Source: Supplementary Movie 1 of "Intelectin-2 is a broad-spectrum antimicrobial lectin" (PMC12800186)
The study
The authors make recombinant mouse and human intelectin-2, sugar-binding proteins (lectins) secreted at mucosal surfaces, and test which sugars, mucins and microbes they bind and what follows for the bacteria.

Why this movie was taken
It is the untreated control for films of bacteria given mouse intelectin-2. Live Limosilactobacillus reuteri (strain DSM 20016 in the methods), a gram-positive gut bacterium, sit in a lysine-coated imaging well in HEPES buffer with calcium, BSA and Tween-20, with no lectin added. Grey is brightfield. Green is SYTO BC, a nucleic acid stain that labels the bacteria. Red is the fluorescent antibody StrepMAB-Classic 649, which detects the tag on the lectin; here the antibody is present without any lectin. Single merged panel, 40x water-immersion objective. The legend states one image every 10 min over 6 h; the file has 24 frames and no printed clock, so the exact time covered is uncertain. Scale bar 20 µm.

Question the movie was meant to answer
Without lectin, what do the bacteria's shape, position and green and red signals do over hours of imaging?

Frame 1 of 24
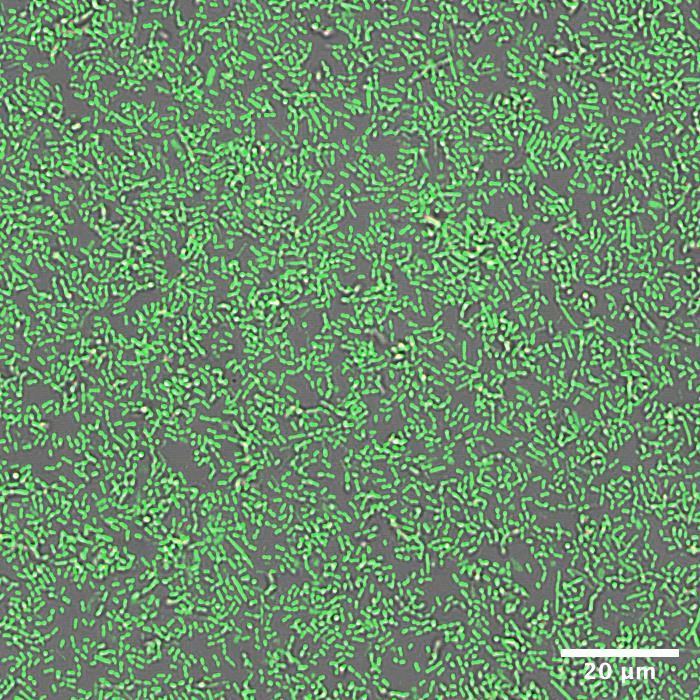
Limosilactobacillus reuteri is a non-motile, gram-positive gut rod whose thick peptidoglycan wall holds its shape against turgor. Teichoic acids and other glycans on that wall are the kind of surface a lectin can meet. In other work, intelectins use bound calcium to grip exposed diols on microbial sugars, which is why the buffer contains calcium. Here the lectin is withheld, so the film tests what the cells, the nucleic acid stain and the anti-tag antibody do on their own. The negatively charged walls probably hold the cells to the lysine coat, and HEPES with BSA offers little to ferment, so sustained growth would be surprising.

At the start, the bacteria form a dense but mostly single layer of separate short rods, roughly 1–2 µm long, with bare surface between them. Some are paired end to end or longer, consistent with cells caught in division or short chains. Nearly all are filled with SYTO BC, so their nucleic acid is retained; the dye enters live and dead cells alike, so this does not prove viability. StrepMAB signal is nearly absent, with only faint spots on scattered cells or small clumps, probably nonspecific antibody sticking since there is no tagged lectin to detect.

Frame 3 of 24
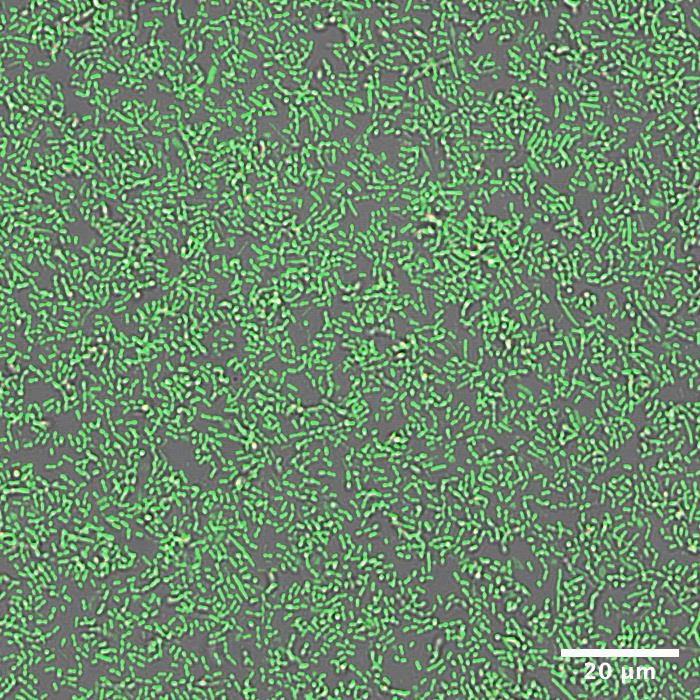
The bacteria are simply holding their state. The same separate rods, end-to-end pairs and longer filament-like cells lie in the same arrangement, and the bare patches between them have neither filled nor widened. That fits firm attachment to the lysine coat, as suggested earlier. A few loosely held cells, mainly in the small clumps, shift or tilt between frames, probably by Brownian motion about a partial attachment, since this species does not swim.

No cell clearly elongates, divides or bursts. This is only two imaging steps, perhaps 20–30 min, so slow growth cannot yet be excluded, although the nutrient-poor buffer makes it unlikely. SYTO BC has dimmed by about 10% across the cells generally, mostly in the first step. A shared change with intact outlines does not look like lysis of individual rods; settling focus, early bleaching or the dye coming to equilibrium could each cause it. StrepMAB remains limited to sparse faint spots, with no spread along cell surfaces, so without tagged lectin the antibody is not progressively coating the bacteria.

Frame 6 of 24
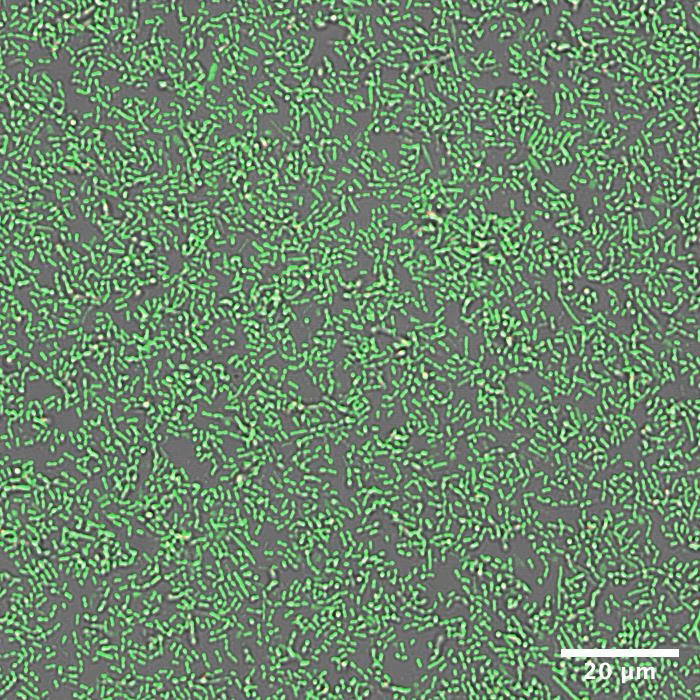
The bacteria are still holding their state: the same rods, end-to-end pairs and long filament-like cells keep their places around the same bare patches, and none clearly lengthens, splits, detaches or bursts. With perhaps 50 to 75 min now elapsed, tracked rods still have a typical length near 1.6 µm, which adds weight to the idea that the buffer does not support growth. A well-fed lactobacillus would probably have lengthened noticeably by now, though very slow growth would be hard to see in such small cells.

SYTO BC still fills nearly every rod, so nucleic acid remains inside intact cell outlines. Its signal drops by about a tenth in the latest step, while brightfield edges sharpen, so a small focus shift explains most of that step. Focus may not explain everything: a few percent had already gone between frames 2 and 4 with similar brightfield contrast, so slight bleaching, dye redistribution or RNA loss shared by all cells is possible. StrepMAB stays confined to sparse faint spots, mostly on the same clumps, which supports nonspecific sticking rather than gradual antibody binding to the walls.

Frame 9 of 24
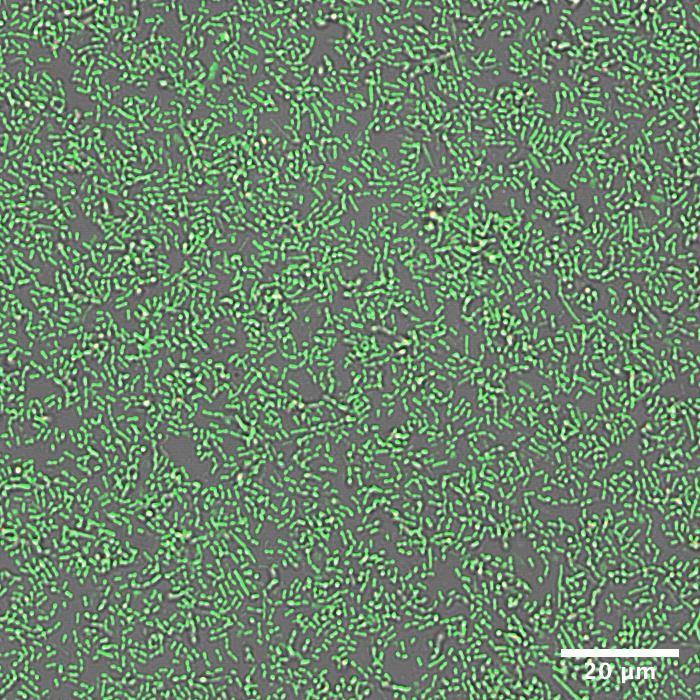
The bacteria remain almost static, now for roughly 80 to 125 min. The same rods, pairs and long filament-like cells surround the same bare patches, and closely packed neighbours on the surface neither draw together nor separate. *L. reuteri* therefore shows no visible tendency to aggregate under these conditions. Firm attachment could itself limit clumping, so this is a baseline for attached cells only. Movement is confined to loosely held cells: in the brightest StrepMAB clump a curved arm of cells swings out of view, and a few raised cells elsewhere tip over.

No rod clearly lengthens, divides or collapses. SYTO BC is now about 14% dimmer than at frame 3 even though brightfield contrast is similar, so part of the fading is probably real. The cells fade together and none empties, which fits bleaching, dye redistribution or gradual RNA loss better than autolysis, the self-digestion in which wall-cutting enzymes outpace wall synthesis. The stain cannot show whether these cells are metabolically active or merely structurally intact. StrepMAB stays on sparse spots whose brightness fluctuates as the clumped cells tilt, and antibody does not accumulate on the surrounding walls.

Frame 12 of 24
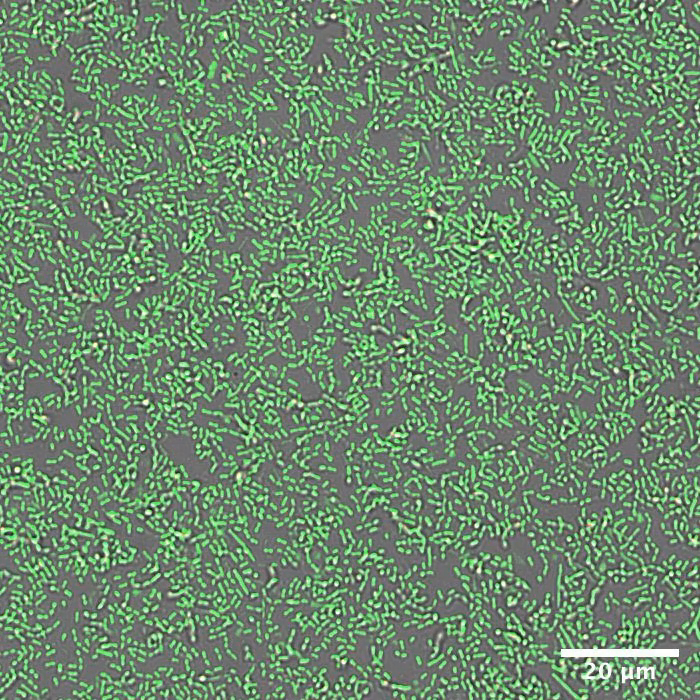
The bacteria persist without visible growth or breakdown, now for roughly 110 to 170 min. The same rods, pairs and long filament-like cells border the same bare patches, with no clear division, detachment, clumping or lysis; only cells in the loose clumps shift slightly.

*L. reuteri* makes most of its ATP by fermentation, so without sugar its energy supply and proton gradient have probably fallen. Cross-linked peptidoglycan needs no continuous ATP to keep its shape, so unchanged outlines show that the walls are holding, not that the cells are still energised. SYTO BC brightens by about 8% since frame 9 as brightfield edges soften. Such a shared gain is better explained by focus than by new nucleic acid in unfed cells, and it shows that part of the earlier paling was reversible. There is no widespread leakage of nucleic acid.

StrepMAB holds steady on the same sparse spots, including the brightest clump. The antibody is neither clearly washing off nor finding new sites, and the surrounding walls remain unlabelled.

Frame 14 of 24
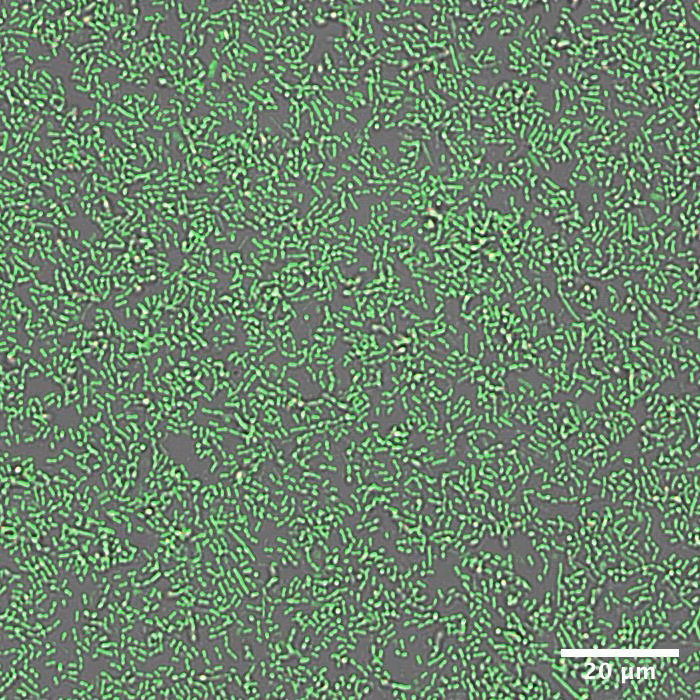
The bacteria are still neither growing nor breaking down, now after roughly 130 to 200 min. The same rods, pairs and long filament-like cells border the same bare patches, with no clear elongation, division, detachment or clumping.

SYTO BC looks slightly paler in many rods, while their brightfield centres and edges become brighter and sharper. A focus shift like the one suspected around frame 6 probably accounts for most of this. Some real dimming remains possible, from bleaching or from RNA loss, since starved bacteria of other species are known to degrade ribosomes and SYTO dyes bind RNA as well as DNA. Leakage through failing envelopes is less likely, because cell outlines stay intact and no emptied cells stand out.

StrepMAB remains on the same sparse spots, including the brightest clump, without spreading over neighbouring walls. This still argues against gradual antibody binding in the absence of lectin.

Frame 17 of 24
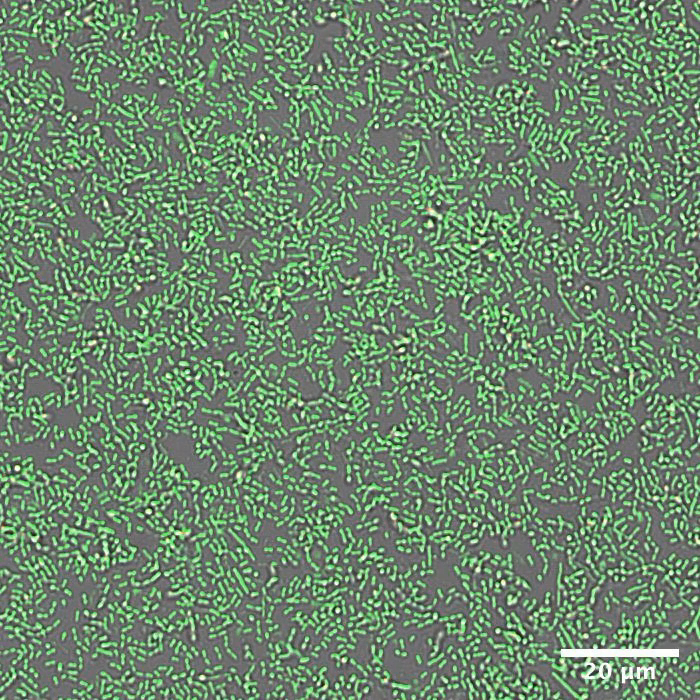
The bacteria still neither grow nor break down, now after roughly 160 to 250 min. The same rods, pairs and long filament-like cells border the same bare patches, and only a few cells in the loose clumps shift or tilt slightly. One partly tethered cell that had lain over returns to an end-on position and stays there, as expected for a cell pivoting on a single contact.

SYTO BC regains about 6% since frame 14, although it stays below its frame 12 level, and bright brightfield centres soften with it. Bleaching or RNA breakdown should not reverse like this, so focus drift becomes the better explanation for the paling at frame 14. It does not account for the earlier dimming, which has not been recovered and could include bleaching or slow RNA loss. The partial recovery also argues against progressive leakage: the cells still hold their nucleic acid, whatever their energy state.

StrepMAB remains on sparse spots, mostly in the same clumps, with small local changes that fit cells tilting or shifting focus. Neighbouring walls stay unlabelled, so hours of exposure to antibody alone still produce no visible coating.

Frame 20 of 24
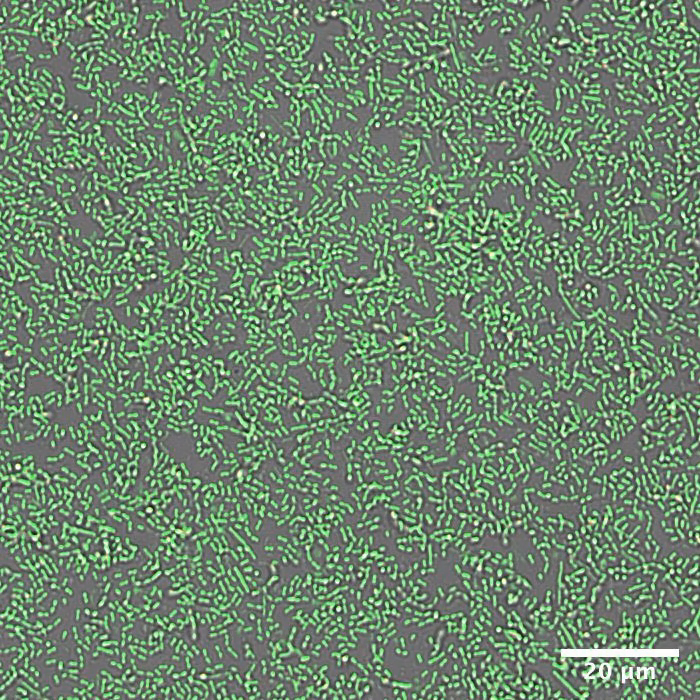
The bacteria still show no net change, now after roughly 190 to 300 min. The same rods, pairs and long filament-like cells border the same bare patches, and none clearly lengthens, divides, detaches or lyses. Cells in the loose clumps still only tilt or shift slightly.

*L. reuteri* tolerates air but generally lacks heme catalase, so hydrogen peroxide formed by its own oxidases or by repeated illumination could stress it. Any such stress has not visibly broken the envelopes: outlines stay intact and SYTO BC still fills nearly every rod. Death without lysis would look the same, so this shows structural survival rather than viability.

SYTO BC shows no progressive fading across this interval, which further supports focus drift for the paling at frame 14. StrepMAB remains on sparse spots, including the same bright clump, and neighbouring walls stay unlabelled.

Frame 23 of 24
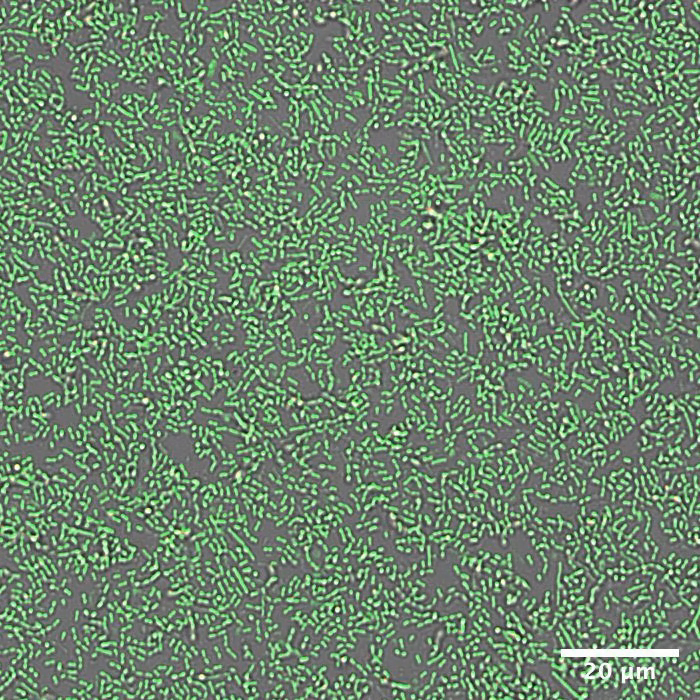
The bacteria end this stretch much as they began it, now after roughly 220 to 345 min: the same rods, pairs and long filament-like cells border the same bare patches, with no clear growth, division, detachment, clumping or lysis. Many rods again look slightly paler with brighter brightfield centres. This coupled change reversed once before, so focus drift remains likelier than nucleic acid loss.

StrepMAB stays on the same sparse spots, including the bright clump, and walls elsewhere remain unlabelled.

Over these hours, buffer, dye, antibody and illumination alone therefore neither visibly break *L. reuteri* envelopes nor draw attached cells together. Wall-wide StrepMAB in lectin-treated cells filmed the same way would therefore point to tagged lectin on the wall. A loss of SYTO BC would need to exceed the decline of about a quarter seen here since the first frame, or to empty individual cells. This control cannot show whether the cells are still alive, since starved or dead cells with intact walls would look much the same.

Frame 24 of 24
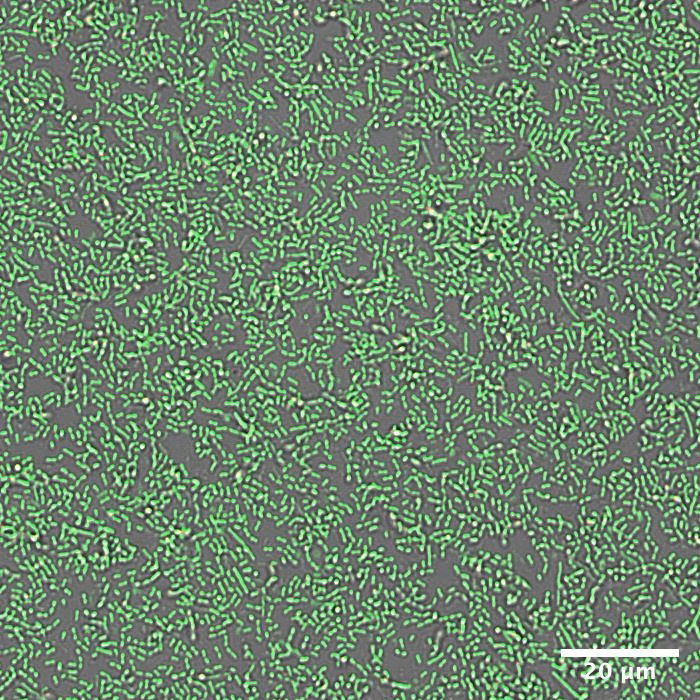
The bacteria finish the film in the arrangement in which they began, after roughly 230 to 360 min. Over this last step the same rods, pairs and long filament-like cells stay in place around the same bare patches, and StrepMAB remains on the same sparse spots. The cross-linked walls still hold, whether or not the cells remain energised. SYTO BC still fills nearly every rod, so nucleic acid stays inside. Its signal is about a quarter lower than in the first frame but the same as at frame 14 under similar brightfield focus, so the fading was early and has not continued.

Clumping in treated wells could not be credited to the lectin alone from this control. StrepMAB is an antibody with two binding arms, so it could in principle bridge tagged lectins on neighbouring cells, and with no tag present that possibility goes untested here. Wall-wide StrepMAB or emptied cells would still stand out clearly against this baseline.

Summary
*Limosilactobacillus reuteri* is a non-motile rod whose cross-linked peptidoglycan holds its shape without continuous ATP. The lysine coat probably anchors its negatively charged wall. From the first frame, a dense, mostly single layer contains short rods, end-to-end pairs and a few long filament-like forms. Nearly all keep their places to frame 24, roughly 230 to 360 min later: among 141 tracked rods, 95% move less than about 0.3 µm relative to their neighbours, and typical length stays near 1.5 µm. Cells in loose clumps tilt, pivot or settle, mostly in the first half. No clear growth, division, aggregation or lysis appears, as expected if the buffer offers little to ferment.

SYTO BC fills nearly every rod throughout, so envelopes still retain nucleic acid. Its signal falls by about a quarter between frames 1 and 8, in all cells together, then levels off. Later dips and partial recoveries, as at frames 12, 14 and 17, follow brightfield sharpness and are probably focus. The early loss is larger than focus readily explains; bleaching, dye redistribution or RNA loss could contribute. StrepMAB remains on sparse spots, probably nonspecific sticking, and never visibly coats the walls.

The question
Without lectin, the bacteria keep their shape and, apart from small movements in loose clumps, their positions. SYTO BC stays inside nearly all cells but dims early and modestly, and StrepMAB stays confined to sparse spots. Frames 1, 3, 9, 14 and 24 show this directly. In the companion film with intelectin-2, by contrast, the StrepMAB-positive area rises about threefold between frames 8 and 9 as much of the field rearranges, and no such step occurs here. If that step includes adding or mixing in the lectin, this control shows no matching disturbance. The movie answers clearly for shape, position and lack of wall-wide antibody, but only partly for SYTO BC, because a treated-cell loss must exceed the decline seen here and focus still blurs small changes. The exact duration is uncertain. Nor can it establish viability, or show whether StrepMAB could cross-link tagged lectins, because no tag is present.

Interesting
First, these cells resist visible autolysis in nutrient-poor buffer. In the same strain, autolysis followed over days is strongest near pH 6.5 (PMC8150876), so a few hours may simply be too short; starvation may also restrain wall-cutting enzymes, or the cells may be dead but intact. I am confident of the intact outlines, not the cause. Plate counts, a membrane-potential dye and propidium iodide over six hours would separate these.

Second, SYTO BC fades early and then stops. Steady bleaching should have continued, so dye reaching equilibrium or early ribosome loss deserves a test; starved *E. coli* degrades much of its rRNA (PMC9973347). I am fairly sure of the fading, unsure of its cause. An unexposed neighbouring field, a DNA-only dye and autofocus would help. The long forms also persist unchanged; a membrane or fluorescent D-amino acid label would show whether they are chains or undivided cells.

Third, StrepMAB favours scattered cells and small clumps. Damaged walls or exposed proteins might bind antibody, or clumps might trap it or simply overlap out of focus. I am moderately sure the pattern persists, but its cause is a guess. An isotype control, competition with free Strep-tag peptide, a dead-cell stain and confocal stacks would help.

